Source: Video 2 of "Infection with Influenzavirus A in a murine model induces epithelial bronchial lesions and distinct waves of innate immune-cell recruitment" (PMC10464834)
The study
The authors infect mice through the nose with influenza A virus (PR8, H1N1) and examine the lungs over four days by two-photon microscopy, flow cytometry and cytokine assays.

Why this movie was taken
It belongs to the ex vivo live imaging, in which vibratome lung slices cut without agarose are kept at 37°C to film cells. The mice are CD11c-YFP transgenics (C57BL/6 background), whose CD11c+ lung cells, such as macrophages and dendritic cells, express YFP (yellow). Red is the channel for the modified virus carrying RFP fused to its NS1 protein, marking infected cells. Blue can be collagen second harmonic signal or anti-F4/80-BV421 macrophage staining. The authors sort cells by shape into round and dendritic. Single panel, 35 frames. The file has no descriptive caption: the day after infection, the frame interval, the scale and whether F4/80 stain was used are not known. Red signal suggests an infected lung, but this is not stated.

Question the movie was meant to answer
Do CD11c+ cells in the lung slice move or change shape, and how do they behave towards each other and towards red cells?

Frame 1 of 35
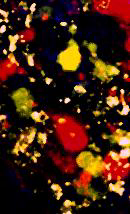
The system is a living slice of mouse lung, where CD11c+ cells patrol the thin-walled alveoli. Alveolar macrophages crawl over the epithelium and engulf particles and dying cells, while dendritic cells extend processes, sample antigen and can carry it to lymph nodes. CD11c-YFP marks both types, so shape alone cannot settle which is which. Influenza replicates mainly in epithelial cells, and NS1-RFP is made only after viral genes are expressed in a cell; RFP inside a phagocyte could therefore mean infection or swallowed debris. The movie asks whether CD11c+ cells move, reshape, and contact each other or infected cells.

At the start, the CD11c+ cells already show both compact and extended forms. One strongly YFP-positive cell is rounded with a blunt extension, and beside it an elongated, dimmer cell holds out a knobbed process. Another dim cell has a small RFP-positive fragment at its edge. Two more lie pressed together between a large, smooth NS1-RFP body and a second one studded with granules, with a smaller RFP body against their other side. The large RFP bodies are probably infected cells, possibly epithelial, and the slice would then already contain established infection. Granules bright in several channels are probably autofluorescent material or debris, so they are weak evidence for uptake. Contact here may be only overlap in depth, and a single frame cannot show motility.

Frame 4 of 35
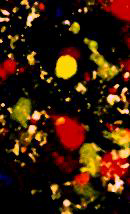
The CD11c+ cells are alive and remodelling, and the strongly YFP-positive one changes most. Its blunt extension first nearly touches a small YFP-positive body, then disappears as the cell briefly flattens, rounds up and shifts away by less than half its diameter. The small body stays behind, so the extension was probably a trailing process or tether, pulled in by actomyosin contraction. The large RFP body hardly moves, which argues against drift of the whole slice.

A diffuse RFP-positive body appears where the extension had been and remains against the cell, dimmer. It arrives within one frame. A rounded RFP body of similar size had just moved almost a cell diameter nearby and vanishes from its old place in that same frame, so the newcomer is probably this loose infected cell or fragment, carried in; one rising from another depth remains possible. This is apposition, possibly overlap, with no sign of engulfment.

The dimmer CD11c+ cells reshape largely in place: one becomes tapered, and the pair beside the large RFP body lengthens. Such probing without much travel would suit macrophages or dendritic cells alike.

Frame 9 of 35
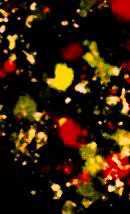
The strongly YFP-positive CD11c+ cell keeps crawling the same way, by about half its diameter, and leaves the diffuse NS1-RFP body behind. It puts out several short spikes, rounds up, then pushes a broad lobe toward nearby granules, probably by cycles of actin protrusion and contraction. The two stay pressed together until frame 8 before a clear gap opens, so the contact lasted about six frames in all; the RFP body is still whole, so this was not engulfment. The small YFP-positive body left at the cell's starting place drops out of view.

The elongated CD11c+ cell on the other side of that body behaves differently. It stays anchored while its knobbed tip swings to the body's edge, draws back, and a thicker side branch then swells toward the same body. This looks like dendritic-type probing, though shape cannot identify the cell.

The large RFP body hollows on the flank near the paired CD11c+ cells, losing over a quarter of its imaged area while the granule-studded RFP body across the pair changes little. Blebbing or death of an infected cell, movement of that flank in depth, removal of a piece, or an unlabelled cell pressing in could explain it; no RFP is seen passing into the pair. The tapered dim cell rounds up again, so its change was reversible.

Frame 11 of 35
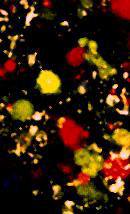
The strongly YFP-positive CD11c+ cell converts its lobe into net movement: its body follows the lobe by about two-thirds of a cell diameter, then rounds into a compact shape with small blunt protrusions. A granular process behind it gives way to a fine beaded thread, possibly a retraction fibre, although a chance line of granules is possible. This fits repeated protrusion and contraction, and takes the cell toward the dim CD11c+ neighbour, now nearly spherical and staying in place.

The elongated CD11c+ cell withdraws its side branch while its knobbed tip enlarges and arches over the diffuse NS1-RFP body. That body shifts toward it and now lies against both tip and shaft. The cell may be pulling or partly embracing it, but the body also brightens, so movement in depth could contribute; it remains whole.

The large RFP body's hollowed flank regains only a little signal and its outline stays indented, so most of the loss persists and its cause is still open. The paired CD11c+ cells draw closer together and press against its tapered end.

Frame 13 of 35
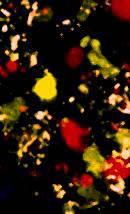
The dim CD11c+ cell leaves its rounded state abruptly: still nearly spherical midway, it then spreads into a lobed shape and shifts away from the strongly YFP-positive cell. That cell advances only slightly and turns angular, with a pointed rear, so no contact between the two is seen. Renewed actin-driven spreading would explain the dim cell's change. A small NS1-RFP fragment appears beside it, then a mixed RFP/YFP spot sits at its edge. This may be one fragment being captured, but overlap or different fragments are equally possible.

The elongated CD11c+ cell loses its hold on the diffuse RFP body. Its knobbed tip lifts away and a gap opens, while the body dims but stays whole. The apparent embrace was therefore transient, and the dimming suggests the body is also moving in depth.

The large RFP body's indented flank hollows further and its imaged area keeps falling, while the granule-studded RFP body keeps its size. That points to lasting local loss from this plane, by retraction, shedding or a shift in depth, more than to a passing dent. The paired CD11c+ cells condense into one narrower mass between the two bodies, either packed tighter or overlapping in depth.

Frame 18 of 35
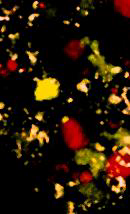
The strongly YFP-positive CD11c+ cell reverses instead of continuing. It rounds up and advances about half its diameter toward the granules ahead, reaching its furthest point at frame 15, then gives nearly all of that ground back and becomes squarish with small projections at its former rear, while the large NS1-RFP body stays put. Probably its protrusions found no lasting grip or directional cue.

The dim CD11c+ neighbour leaves across the field's edge. The RFP fragment does not leave with it, appearing instead against the strong cell for one frame, so stable capture by the dim cell now looks unlikely. Another fragment also separates from a faint CD11c+ cell near the field's edge.

The elongated cell's knobbed tip swings back to the diffuse RFP body and stays there, making this a repeated contact. A brief mixed signal at the tip could be overlap; the body remains whole.

The large RFP body's hollow becomes a dark pocket with a thin RFP rim, then the rim goes too, leaving a smooth oval with little more than half its starting area. The flank was thus lost from this plane rather than refilled: a retracted or shed bleb, or a shift in depth, would fit better than a neighbour that had merely pressed in. The paired CD11c+ cells spread again beneath it, so their condensation was reversible.

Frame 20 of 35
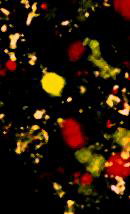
The strongly YFP-positive CD11c+ cell has reversed and now crawls back the way it came, toward the diffuse NS1-RFP body. It extends a short spike on the side nearer that body as it moves, then withdraws it and rounds up after travelling about a third of its diameter. The large RFP body barely shifts, so this is the cell's own motion. It probably re-formed its actin-rich front on a new side; one reversal cannot show attraction to infected cells, and a gap remains.

The elongated CD11c+ cell keeps its knobbed tip at the diffuse RFP body while its base thins, so this contact is outlasting the earlier ones. The body narrows and brightens, through deformation or a change in depth, but shows no loss of material.

The paired CD11c+ mass resolves into two rounded lobes, favouring two adjacent cells. The CD11c+ cell at the field's edge pulls in its tapered process, leaving a small separate YFP-positive spot.

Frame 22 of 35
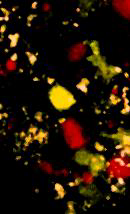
The strongly YFP-positive CD11c+ cell turns again and crawls about three-quarters of its diameter toward the large NS1-RFP body, away from the diffuse one. That weakens the idea of attraction to the diffuse body and fits searching with frequent turns. A blunt lobe bulges at its rear midway and is then drawn in, and the cell becomes angular with a new point at its side, probably through rear contraction and fresh protrusion. A narrow gap to the RFP body remains. A granule in its path now lies within the cell's outline but has not moved, so uptake has begun or the cell is merely passing over it.

The elongated CD11c+ cell switches contacts on the diffuse RFP body. Its knobbed tip swings up off the body's face while its side branch reaches the same body at frame 21; by frame 22 the branch has drawn back and the tip has thinned to a fine link, so the hold is weakening. The CD11c+ cell at the field's edge re-extends a long process. The paired cells briefly part and rejoin, further supporting two cells. RFP-positive fragments brighten nearby, perhaps debris entering the imaged depth.

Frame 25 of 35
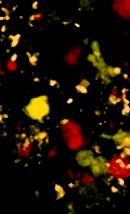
The strongly YFP-positive CD11c+ cell abandons one probe and makes its fastest move so far. It first sends a thick arm to a granule cluster and a second point to another granule. It then withdraws both and relocates about a full diameter within one frame, away from the cluster, before slowing. Probably the arm gained no lasting grip and contraction released it toward a new front. The granule that had lain inside its outline is left behind in its old position, so the cell had passed over it without taking it up. Its new leading side forks around another granule and then covers it; by the same reasoning this is contact, not proven phagocytosis. The cell again passes the large NS1-RFP body without touching it.

The elongated CD11c+ cell loses its fine link to the diffuse RFP body, leaving a gap and a tiny YFP-positive spot, perhaps a remnant of the tip. The paired cells separate fully, then touch again, confirming two cells. Small RFP bodies change position independently nearby, so some may be carried or motile.

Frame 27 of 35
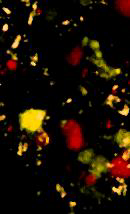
The strongly YFP-positive CD11c+ cell keeps migrating in its new direction, but slows as it meets a granule cluster that now carries NS1-RFP. It advances about half a diameter in one frame with a rounded outline, then only edges sideways while spreading into an angular shape. A granule beside its forked front stays in place and ends up just outside its flank, again passed without lasting uptake.

The granule cluster reorganises as the cell arrives. Diffuse RFP patches lie among its granules at first contact; one frame later one part touches the cell's edge as a compact, ring-like, RFP-positive mass, while the rest stays apart as a separate granule clump. It may be an infected, dying or phagocytic cell; a small RFP body nearby is lost from view at the same time and could have joined it. No RFP is seen entering the CD11c+ cell.

The elongated CD11c+ cell thins into a beaded shaft, which suits process retraction, early fragmentation or parts leaving the imaged depth. The YFP-positive spot by its tip enlarges beside the diffuse RFP body, so it may be part of a still-connected process rather than a remnant. One paired cell extends to touch a small RFP body, while the edge cell's process withdraws.

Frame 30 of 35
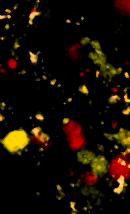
The strongly YFP-positive CD11c+ cell breaks off from the granular, partly NS1-RFP-positive body and migrates just over one diameter past it. It first pushes a lobe toward a granule pair while its rear trails fine threads and a lagging granule. It then rounds up and jumps forward, and finally elongates with a pointed end away from the body. This fits protrusion followed by rear contraction and detachment. The granule that lay within its corner stays behind, again without lasting uptake; the pair ahead is now covered, which alone does not show phagocytosis.

The granular body opens from a ring into an elongated mass that bridges to the cell's edge before a gap forms. Adhesion may have stretched it, or it may be a phagocyte changing shape itself; no RFP transfer is visible.

The elongated CD11c+ cell thickens into a continuous lobed shaft and its tip spot rejoins it, arguing against fragmentation or a severed remnant. The diffuse RFP body beside it dims by about a third, with a deeper dip midway. The whole field is slowly losing signal but by less than this, so movement in depth or loss of RFP must add to it. The edge cell re-extends its process.

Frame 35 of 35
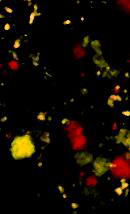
The strongly YFP-positive CD11c+ cell ends the movie with another reversal. It first edges further along its old course with a pointed front, then raises a ragged lobe on the opposite side, rounds up and follows that lobe back by roughly half a diameter. Probably a new actin-rich front replaced the old one, as in its earlier turns.

The granular, partly NS1-RFP-positive body arches toward the cell, then breaks into granules and a diffuse RFP patch before only a faint remnant is left. Disintegration or movement out of depth would fit; a brief RFP tint at the cell's lobe does not prove uptake.

The diffuse RFP body brightens again as it meets the elongated cell's tip, even though the rest of the field keeps fading, so its earlier dimming was probably depth rather than lost RFP. The paired cells part, and a granule bridges one to the granule-studded RFP body.

Overall, CD11c+ cells roam or probe in place. The roaming cell's contacts with RFP bodies are transient and the elongated cell's are repeated, whereas the pair has stayed beside the same two RFP bodies nearly throughout; none shows engulfment.

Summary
CD11c+ macrophages and dendritic cells survey the lung by crawling or extending processes, probably through cycles of actin protrusion and rear contraction. The frame interval is unknown, so times are frame numbers.

The brightest CD11c-YFP cell roams. It lies against a diffuse NS1-RFP body in frames 3–8, has travelled about one and a half diameters by frame 11, and advances to frame 15 before giving back about half a diameter by frame 18. It continues this reversal to frame 20, turns again by frame 22 and makes its fastest move, over one diameter, between frames 23 and 24. It touches and passes a granular, partly RFP-positive body in frames 26–30 and reverses again by frame 35. It ends about four and a half diameters from its start after a winding path of roughly ten, while the large RFP body barely shifts.

Other CD11c+ cells work mostly in place. The elongated cell repeatedly reaches toward the diffuse RFP body with its tip and a side branch, and the paired cells press together, part and rejoin beside two other RFP bodies. One dim cell spreads at frame 13 and leaves across the field's edge by frame 17. The large RFP body loses one flank from view by frame 16. No RFP body is seen to be engulfed.

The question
The movie answers the question partly. Motility and shape change are clear: the bright cell migrates (frames 1, 11, 24 and 35), while the elongated, paired and edge cells reshape with little travel.

Among CD11c+ cells, the pair's repeated touching and separation (frames 20–35) is the only well-supported interaction; the bright cell makes no visible contact with its dim neighbour.

Toward RFP bodies, behaviour differs by cell. The bright cell's contacts are transient (frames 3–8 and 26–30), the elongated cell's are repeated (frames 6–22 and 34–35), and the pair stays at or very near a granule-studded RFP body and a smaller one nearly throughout. Attraction, infection of CD11c+ cells and uptake are not shown. Signal fades across the whole field, granules included, to under a third of its starting mean, so slow dimming is not evidence of RFP loss. Overlap in depth, unknown timing, the few cells and the absence of an uninfected control also limit the answer.

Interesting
1. The brightest CD11c+ cell is rounded and roams, whereas dimmer cells mostly stay put. In agarose-inflated lungs of CD11c-eYFP mice, rounded cells were faster than extended ones, but those were the dim, macrophage-like cells, and the bright cells were extended and dendritic-like [PMC3606384]. This cell fits that pattern by shape and speed but not by YFP, so brightness may reflect activation, depth or another cell state. Confidence is low, because this is one cell whose YFP signal is saturated. Tracking many cells in 3D with Siglec-F, CD11b and MHC-II staining would test it.

2. The elongated cell returns to the same diffuse RFP body after losing contact (frames 6–22 and 34–35). This could be selective sampling, or chance between anchored neighbours. Confidence is moderate for repeated apposition and low for selectivity. Fast z-stacks, a membrane dye and contact rates against uninfected cells would help, as would blocking phosphatidylserine recognition.

3. The large RFP body hollows on the flank beside the paired CD11c+ cells, regains little, and by frame 16 is a smooth oval with little more than half its starting area; the granule-studded RFP body keeps its area over the same frames. Blebbing or shedding, early death, removal of material by a neighbour or a shift in depth could explain it. Confidence is high that this flank left the imaged plane and low for the cause; later shrinkage and the two-lobed look at frame 35 are less certain because of fading. Annexin V, a caspase reporter, and epithelial and leukocyte labels in z-stacks would separate these.

